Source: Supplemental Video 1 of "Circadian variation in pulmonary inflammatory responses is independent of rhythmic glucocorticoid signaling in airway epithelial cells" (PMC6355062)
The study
The authors ask how the circadian clock and glucocorticoid signalling interact in the mouse lung. They use mice lacking the glucocorticoid receptor (GR) in airway epithelium (Ccsp-GR-/-) and littermate controls (GR WT), all carrying the clock reporter PER2::LUC.

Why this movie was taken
It is one of two recordings of living lung slices (275 µm thick) kept in luciferin medium, one apparently for each genotype. This one is probably GR WT, judging only by file order and the figure layout; no label confirms it. Grey level is light emitted by the PER2-luciferase fusion protein (brighter means more reporter signal), collected on a luminescence microscope. Single panel, no printed clock or scale bar. The methods give 1 h photon-count bins, so one frame is probably about 1 h, though this is not stated for the file. Dexamethasone, a GR agonist (200 nM in the methods), was added during the recording; the frame is not marked. The authors compared bronchiole and parenchyma regions.

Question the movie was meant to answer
How does the PER2::LUC signal behave over time in different regions of the slice, and does it change after dexamethasone?

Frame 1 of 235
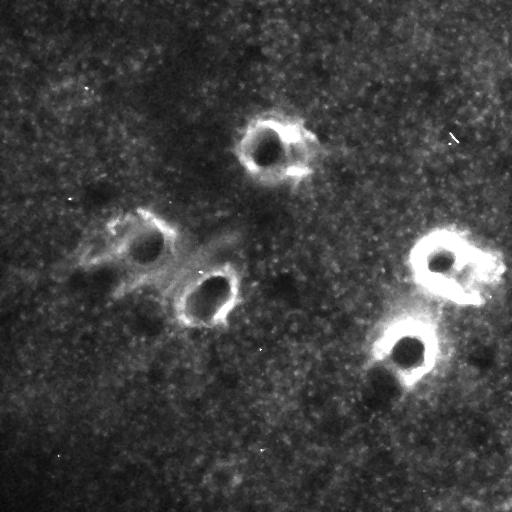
Airway cells in this living mouse lung slice carry far more PER2::LUC than the gas-exchange tissue around them: five bronchiole cross-sections glow as thick rings around empty lumens, while the parenchyma gives only dim, speckled light from scattered cells or small clusters. The ring probably follows the airway epithelium, rich in club cells, though light scattered through a thick slice blurs the boundary with underlying muscle. The dark round profile beside the lowest bronchiole is probably its companion pulmonary artery, whose wall gives little signal.

In clock cells generally, CLOCK–BMAL1 drives Per2, and PER2 protein returns with CRY to repress that drive before being degraded, so the fusion protein's light rises and falls about once a day. Dexamethasone-bound GR can also act directly on Per genes, so a pulse can reset the phase or boost amplitude. The experiment asks whether airway and parenchyma oscillate together and whether both respond to the drug.

The bronchioles start unequal: the two neighbouring airways on one side saturate the display, while the other three have thinner, patchier rings. That could reflect phase, cell number, cut angle or depth. One frame gives a level, not a phase, so it cannot yet show rhythm.

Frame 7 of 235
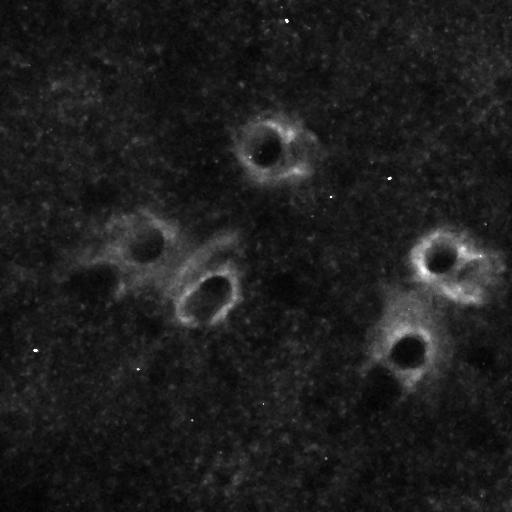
PER2::LUC is falling throughout the slice, in airway and parenchyma together, as expected if degradation is outpacing new synthesis while the clock represses Per2. Over what is probably about six hours, every bronchiole ring and the speckled gas-exchange tissue dim steadily, with no rebound. The parenchyma and most airway rings lose about half their light, though saturation hides the true start in the brightest pair.

A shared descent fits cells at a similar falling phase, perhaps aligned by slicing or fresh medium. Settling of luciferin supply or fading of a handling-induced Per2 surge would look the same, so only a later rise can establish rhythm.

The decline is uneven: the lower airway of the bright pair drops to near the level of the others, while the curved band beside the oval bronchiole loses only about a quarter of its light as the oval wall itself loses nearly half. Starting inequality may therefore be partly temporal, not just cell number or depth. The upper airway's wider lumen reflects reduced glare, not dilation.

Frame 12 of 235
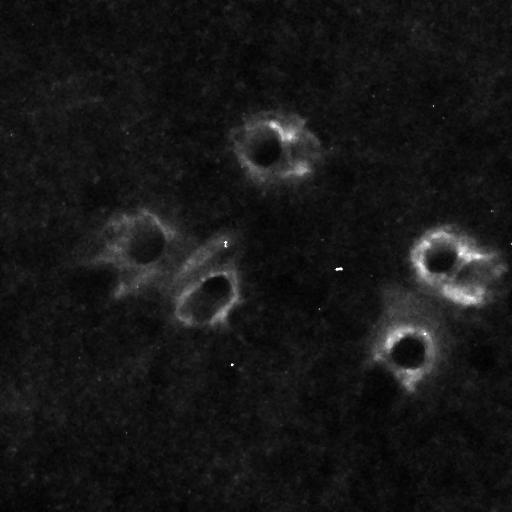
Airway and gas-exchange tissue now part ways: PER2::LUC stops falling in the airways and begins to recover, while the parenchyma keeps dimming and its speckles nearly vanish. The bright pair reaches its low near frame 9, then brightens along the epithelial ring and in the patches beside it. The uppermost airway follows in local patches, but the oval bronchiole has recovered little.

In the airway cells, new PER2 synthesis probably now exceeds degradation, as happens when repression of CLOCK–BMAL1 lifts. Parenchymal cells may be at a later-turning phase, or may be losing a handling-induced signal. A slice-wide change in luciferin alone cannot explain opposite trends, so the earlier shared descent did not mean a shared phase. One upturn is still not a rhythm, and with drug timing unmarked it cannot be assigned to dexamethasone.

The diffuse glow between the bright pair fades as their rings brighten, so it is probably not just scattered ring light; other cells likely contribute.

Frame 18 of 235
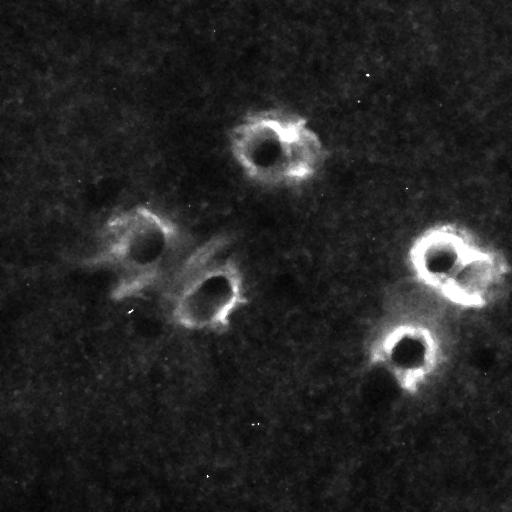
Airway cells are now accumulating PER2::LUC steadily, and the gas-exchange tissue has turned upward behind them. The bright pair climbs with every frame until its rings saturate again, and the uppermost airway follows, strongest in the patches that recovered first. The oval bronchiole and its neighbour each gain about two thirds, the oval mainly along one side of its wall. Parenchymal speckle, at its low near frame 12, returns faintly even far from the airways, so scattered ring light is unlikely to explain it.

This supports a later trough in parenchyma over simple loss of a handling-induced signal. Its lag is only about two frames behind the bright pair, and less behind the oval bronchiole and its neighbour, so the airways themselves are slightly staggered.

The curved band rises by about a quarter and the glow between the bright pair by more than a third, much less than the nearby rings. Much of that rise could be light scattered from those rings, or cells there may have a weaker or differently timed rhythm.

The smooth, staggered climb fits renewed CLOCK–BMAL1-driven synthesis outpacing PER2 degradation. A drug effect cannot be excluded, and a peak followed by another fall is still needed to show rhythm.

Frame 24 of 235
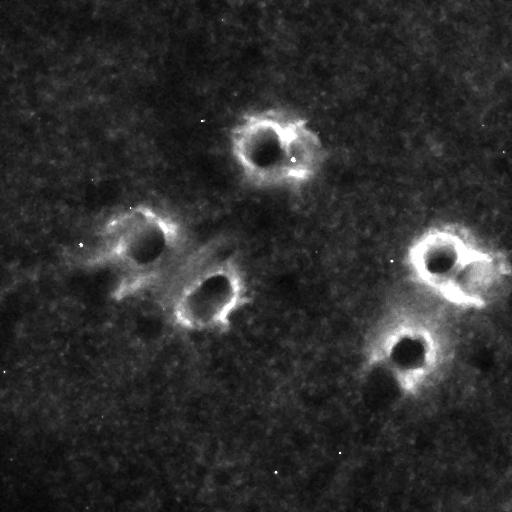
The airways crest and start down while the gas-exchange tissue is still reaching its own maximum. PER2::LUC peaks near frame 21 in the bright pair and near 22–23 in the other three airways, and by frame 24 the lower bright airway has lost about a tenth. Parenchymal light keeps edging up until about frame 23 and holds through 24, so a general loss of luciferin or viability does not explain the airway decline.

With bright-pair troughs between frames 9 and 10, this crest comes about 11–12 frames later, roughly half a circadian cycle if frames are hourly. Probably PER2 has built up enough to repress CLOCK–BMAL1 again, and degradation is catching up with synthesis.

Phase or amplitude also varies around the airways: the oval bronchiole's wall lights up more evenly as its initially dim side catches up. The curved band beside it ends no brighter than it began, losing contrast against the brighter tissue around it, while the glow around the lower bright airway strengthens, perhaps from earlier- and later-phased surrounding cells, though scattered ring light contributes. One crest is still not a sustained rhythm.

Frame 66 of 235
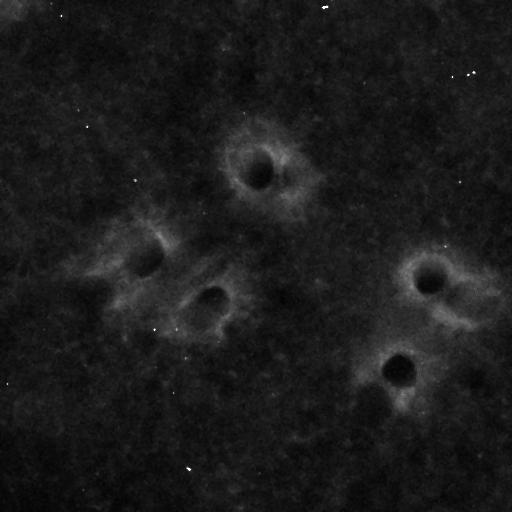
The airway clocks keep cycling, but with less PER2::LUC at each crest. The rings fall to a low near frame 33–34, crest at 43–44, bottom out near 56 and have climbed to another, lower crest by about 65–66. Successive crests and lows lie about 22–23 frames apart, a roughly daily period if frames are hourly, so this is now a sustained though damped rhythm. Renewed PER2 synthesis after each low probably drives each rise. The timing fits the existing rhythm, so it needs no dexamethasone response.

The gas-exchange tissue follows about two frames later, with lows near 35 and 58 and a crest near 46. Its swing shrinks faster than the airways': it has regained less than a tenth by 66.

Cells drifting out of step would lower and broaden the summed rhythm; luciferin depletion or cell loss could also lower it. The crisp epithelial rings have softened into broad halos, perhaps because surrounding cells now contribute relatively more, though slice movement and defocus could do the same.

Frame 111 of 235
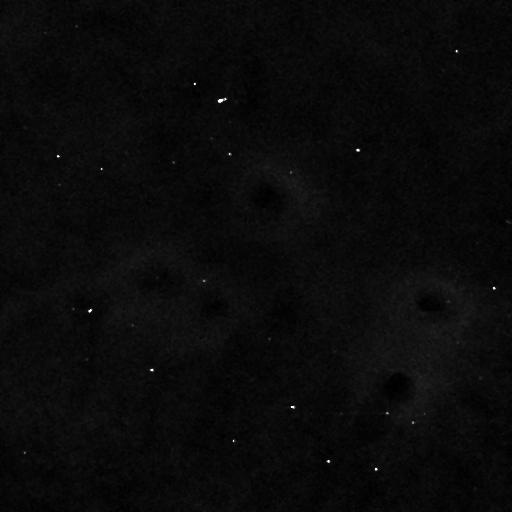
The slice's PER2::LUC output largely collapses, leaving a faint airway rhythm on a falling baseline. After the crest near 65–66 the rings lose nearly half their light by frame 74 and are dim halos by about 81. The halos then hold through 81–90, standing out most from the parenchyma near 88, fade through the 90s to about 103, and regain slightly over the parenchyma by 109–111. The earlier 22–23-frame spacing puts a crest near 88 and another near 110, so the airway timing probably persists, although the last rise is barely above noise.

The gas-exchange tissue simply runs down, with no clear crest after about 67. Desynchrony cannot be the main cause of the collapse: it would flatten the rhythm toward its average, whereas the average itself falls in both compartments. Luciferin depletion, fewer viable cells or lower reporter synthesis are more likely. Defocus blurs the rings but should not darken the whole field.

The upper airway of the bright pair flattens, perhaps by contraction or slice deformation. No dexamethasone-like surge occurs anywhere in this stretch.

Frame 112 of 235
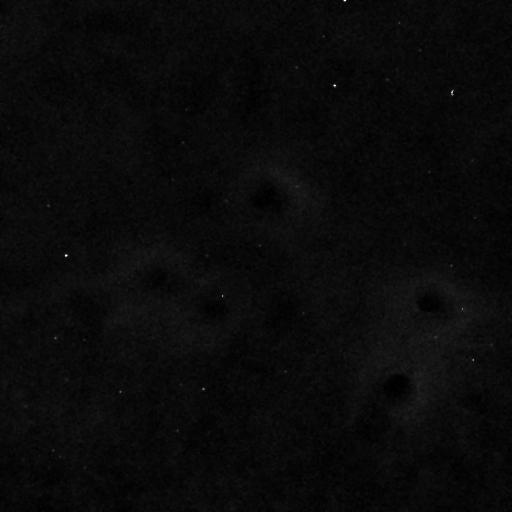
The airway cells show no resolvable change in PER2::LUC from frame 111 to 112. One interval, probably about an hour, is too short to reveal a slope in so strongly damped a rhythm. It falls near where the 22–23-frame spacing would place another crest, so a flat signal is compatible with a faint crest but does not confirm one.

The slice is weak but not silent. All five bronchioles still sit in halos brighter than the gas-exchange tissue, strongest around the bright pair and the tissue joining them. Some cells there must still be alive and making reporter, with luciferin and ATP to make light, so the collapse is partial. The bright pair still leads, as at the start, which fits a slice-wide loss such as luciferin depletion, though partial cell loss or reduced synthesis could also preserve it.

The isolated bright points change position between single frames and are probably detector events, not parenchymal cells. No dexamethasone-like response appears here.

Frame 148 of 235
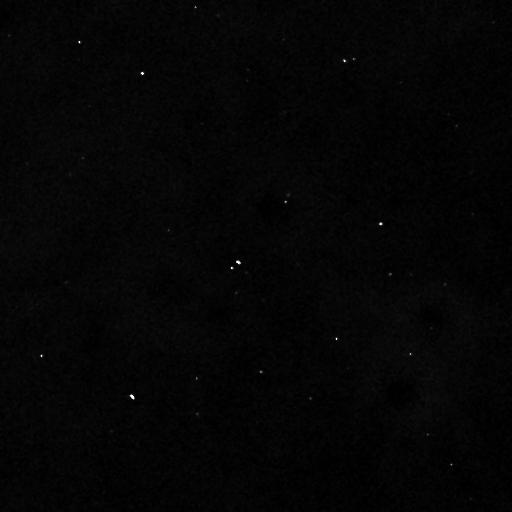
The slice's PER2::LUC output runs down further, and the airways lose most of their remaining lead over the gas-exchange tissue. That lead falls by a third to two thirds, depending on the airway, between frames 112 and 125, holds unevenly until about 136, then shrinks again through 148. By the end only the bright pair and the tissue joining it stand out clearly.

The uppermost airway and the one beside the oval bronchiole regain a little over the parenchyma around 131–136, although their absolute light does not clearly rise. A residual clock-driven rise could explain that pause, since the 22–23-frame spacing predicts a low near 123 and a crest near 133, but the change is barely above noise and establishes no cycle.

Both compartments fall, so depleted luciferin or ATP, cell loss or reduced reporter synthesis remain likely. The lumens stay open, so the airways have not collapsed, though that does not show that their cells are healthy. No dexamethasone-like rise appears, though with so little light a modest response could go undetected.

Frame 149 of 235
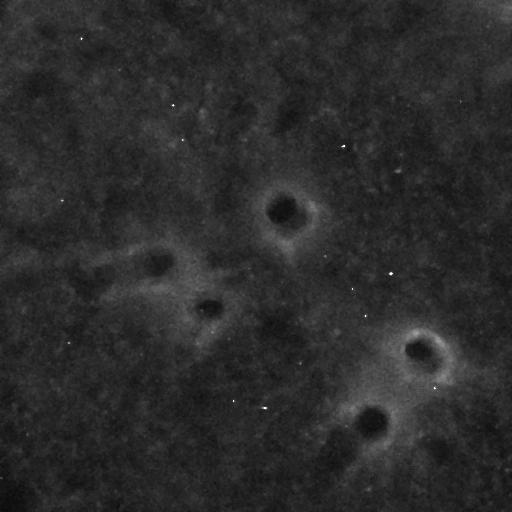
The lung cells regain a strong PER2::LUC signal between two consecutive frames. Every airway wall and the surrounding gas-exchange tissue brighten together, too abruptly and uniformly for a normal circadian upswing. The slice was probably handled here: all five airways turn together by roughly twelve degrees, and their walls return to focus. This is the likeliest point for dexamethasone addition, perhaps with fresh luciferin medium, though nothing confirms either and the true time gap may exceed an hour.

Renewed luciferin would let reporter already in the cells emit more light, and changed exposure or display scaling could add to that. GR can induce Per genes quickly, but one frame cannot separate new PER2 from restored detection.

Many cells evidently survived, so the earlier collapse was less likely caused by extensive cell loss; luciferin shortage now seems stronger. Airways still lead, brightest along one side of the bright pair's upper ring. Whether the clock was reset needs the next crests and troughs.

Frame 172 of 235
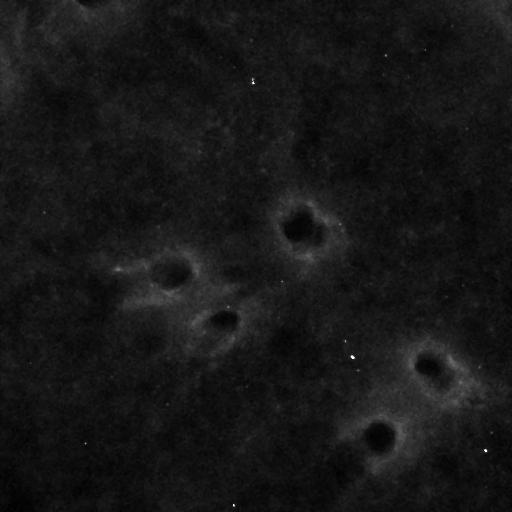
Airway and gas-exchange cells mount a large, shared PER2::LUC pulse: both brighten until about frame 158, are falling steeply by 162–165, reach a low near 170 and have begun to recover by 172. The parenchyma, earlier about two frames behind the bright pair, now crests with the airways and outshines any of its earlier crests. It falls nearly fivefold from crest to low, against less than twofold in its first cycles, so its swing has grown. The companion vessel beside the lowest bronchiole stays dark, so scattered light does not explain the widespread speckle.

If dexamethasone was added near frame 149, GR-driven Per transcription would fit the enlarged parenchymal pulse, with repression and PER2 degradation ending it. The airway timing needs no such shift: the old 22–23-frame rhythm, carried through the dim stretch, predicts a low near 149 and a crest at about 156–161.

Fresh luciferin probably restored detection, so part of the climb may be the ongoing rhythm made visible again. Luciferin level can itself alter the apparent amplitude and phase of PER2::LUC, as in cultured fibroblasts (PMC5117186), and medium handling alone shifts clocks in atrial tissue (PMC3479129). By 172 airway rings still outlast the dim parenchyma.

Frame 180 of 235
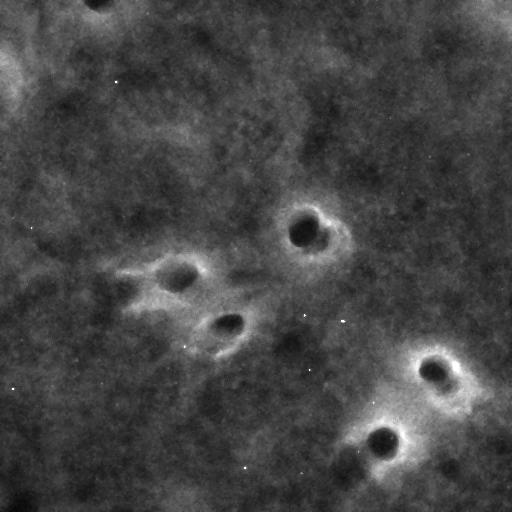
Airway and gas-exchange cells build a second shared PER2::LUC cycle. From the low near frame 170, both brighten smoothly through 172–179 with no visible lag. By 180 all five airway walls stand out strongly and the parenchyma is lit again across the slice. The gain is largest around the bright pair, while the companion vessel beside the lowest bronchiole stays dark.

This rise needs no new handling, since there is no abrupt jump like that at frame 149. It also shows that the steep fall by 168 was not lasting substrate exhaustion. Repression has probably lifted, so that CLOCK–BMAL1 drives new PER2 synthesis faster than it is degraded.

The old airway rhythm, at 22–23 frames per cycle, would also be rising here, so the climb gives no evidence that the airway clock was shifted. What has changed is the relation between compartments: the parenchyma now rises with the airways instead of behind them, by nearly fourfold from its low. Dexamethasone could do this, as could a medium change. The steps shrink between 179 and 180, but no crest is established yet.

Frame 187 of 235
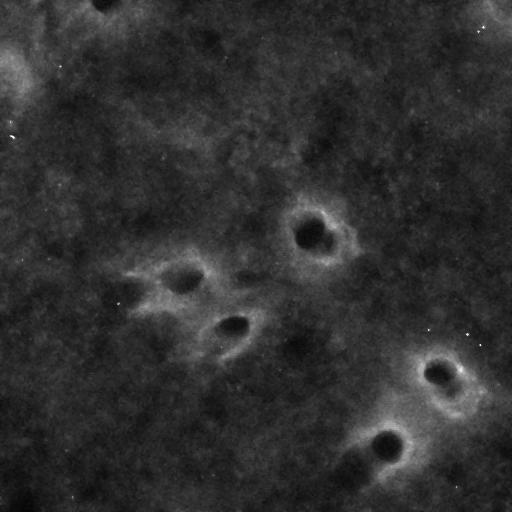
Airway and gas-exchange cells pass a second shared crest and turn down together. PER2::LUC holds near its maximum through about frames 180–182, slips by 183, and falls clearly through 185–187 in all five airway walls and across the parenchyma. The crest comes about 23 frames after the one near 158, a roughly daily interval if frames are hourly. Accumulated PER2 is probably again repressing CLOCK–BMAL1, so degradation outpaces synthesis.

Two aligned crests show a sustained rhythm, not a one-off induction. The old airway rhythm, at 22–23 frames per cycle, also predicts a crest within about three frames of 181, so the airways may simply have kept their phase while the parenchyma came into line with them. Dexamethasone and medium change remain inseparable here.

The parenchyma fades at least as early as the airways, so its former lag has not returned. The airway walls stay sharp while dimming, which argues against defocus. Light also persists in the tissue joining the bright pair and at one spot in its upper airway's wall, perhaps from higher expression or slightly later-phased cells.

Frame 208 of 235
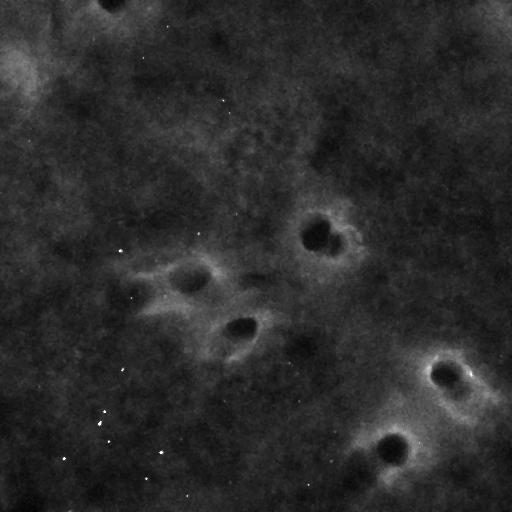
Airway and gas-exchange cells complete another shared PER2::LUC cycle. Signal falls to a low near frame 194, is rising by 197, and peaks near 205 in all five airway walls, with the parenchyma following the same course. By 208 airways and parenchyma have both slipped by about 7–10%, so renewed repression is probably starting and the old lag has not returned.

This crest comes about 24 frames after the one near 181, making three roughly daily crests since frame 149. The old airway rhythm, extrapolated, would crest within a few frames of this one, so the airways still show no clear shift. The lasting change is that airway and parenchyma stay aligned, though its trigger remains unproven.

The crest only roughly matches the already declining signal at 187, so the rhythm is damping again, through desynchrony, luciferin depletion or lower reporter synthesis. The upper bright airway's wall is patchy: the spot seen at 187 is still prominent, and the opposite side of the lumen now outshines it from about 203. Both recur over many frames, so they are probably cells or wall folds with higher local expression and not detector events.

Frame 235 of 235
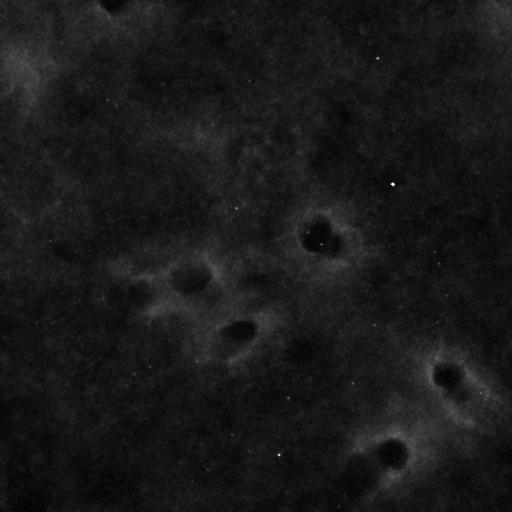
The airway cells complete a fourth roughly daily PER2::LUC cycle since frame 149, weaker than the last. All five walls fade quickly by frame 213, reach a low near 218, crest near 228 and are dim again by 235. That crest is about 23 frames after the one near 205. The old airway rhythm, extrapolated from before frame 149, stays close to this timing, though so long a projection is uncertain; the airways need not have been reset.

The gas-exchange tissue follows the same course, with its low and crest within a frame of the airways', so the alignment lasts to the end. Both the swing and the average light have shrunk, so luciferin depletion or lower reporter synthesis probably adds to any desynchrony.

The formerly bright spot in the upper bright airway's wall is now only a modest streak that rises and falls with the rest, giving no sign of a different phase.

Overall, the slice shifts from staggered, fading regional rhythms to aligned ones with a larger parenchymal swing. A GR-driven effect fits, but attributing it to dexamethasone needs a vehicle control, and a GR-null slice would test the role of airway GR.

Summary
The lung cells probably make PER2 in a daily loop: CLOCK–BMAL1 drives Per2, and PER2 returns to repress it before being degraded. Times assume one frame is about 1 h. Airway PER2::LUC reaches lows near frames 10, 34 and 56 and crests near 21–22, 43–44 and 65, with a faint crest near 88: a period of about 22–23 frames. The gas-exchange tissue is dimmer, lags the brightest airways by about two frames and damps faster. Light collapses in both by frame 148, then jumps about 8–12-fold at 149 as the slice rotates and refocuses, probably because it was handled and given dexamethasone. Airway and parenchyma then cycle together, cresting near 158, 181, 205 and, more weakly, 228.

The airway clock need not have been reset. Its earlier rhythm, carried through the dim stretch, predicts a crest at about 156–161 with no shift. The clearer changes are in the parenchyma: its lag disappears, and its crest-to-low ratio grows from less than 2 to nearly 5.

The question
The movie answers this partly. Regional behaviour is clear: airways emit more light throughout and turn before the parenchyma through the first three cycles. After frame 149 both brighten strongly and stay aligned to the end.

The link to dexamethasone is inferred. The addition is unmarked, and fresh luciferin, focus, exposure or display scaling could contribute to the jump. Luciferin level alone can change apparent PER2::LUC amplitude and phase in cultured fibroblasts (PMC5117186), and medium handling alone shifts the clock in atrial tissue (PMC3479129).

The paper's other recording helps. That slice shifts at its frame 102, probably when handled, without losing its light beforehand or jumping in brightness. Its parenchyma then climbs gradually to a crest 10 frames later, about 8 frames earlier than its own rhythm predicts and about 1.5 times its previous crest. Its airway walls change less, cresting later and only slightly higher. The abrupt jump is therefore peculiar to this slice and fits restored luciferin, while a parenchymal pulse 9–10 frames after handling occurs in both. Weak airway and strong parenchymal responses would fit airway GR loss in the other slice, but neither genotype is labelled, there is no vehicle control, and one slice of each is not enough.

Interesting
First, airway clocks may keep running through the collapse of light. The crest at 158 falls where the earlier cycles place it, which suggests luciferin ran short while the cells kept time. Confidence is moderate, because the cycles between about 100 and 148 are barely measurable. Adding luciferin alone to a dim slice would test it.

Second, cells differ in timing before frame 149 and hardly at all afterwards. The bright pair leads the oval bronchiole and its neighbour by about one frame and the parenchyma by about two; after 149 all crest within about a frame. The curved band beside the oval bronchiole also fades less at first and gains less later than the airway walls, so neighbouring muscle, vessel or epithelial cells may differ in phase or amplitude. Confidence is moderate for the airway–parenchyma difference, low for the band and for cell identity. Single-region phase maps followed by staining for club-cell and muscle markers would help.

Third, the tissue probably compacts: the wider distances between airways shorten by roughly 3–7% between frames 3 and 112, with only about 1–3% further change by 172. Shorter distances shrink more but are less reliable because the lumens deform. Elastic recoil, contraction or tilt could cause this. Confidence is moderate. Brightfield tracking of slice outlines, with and without a contraction inhibitor, would separate these.

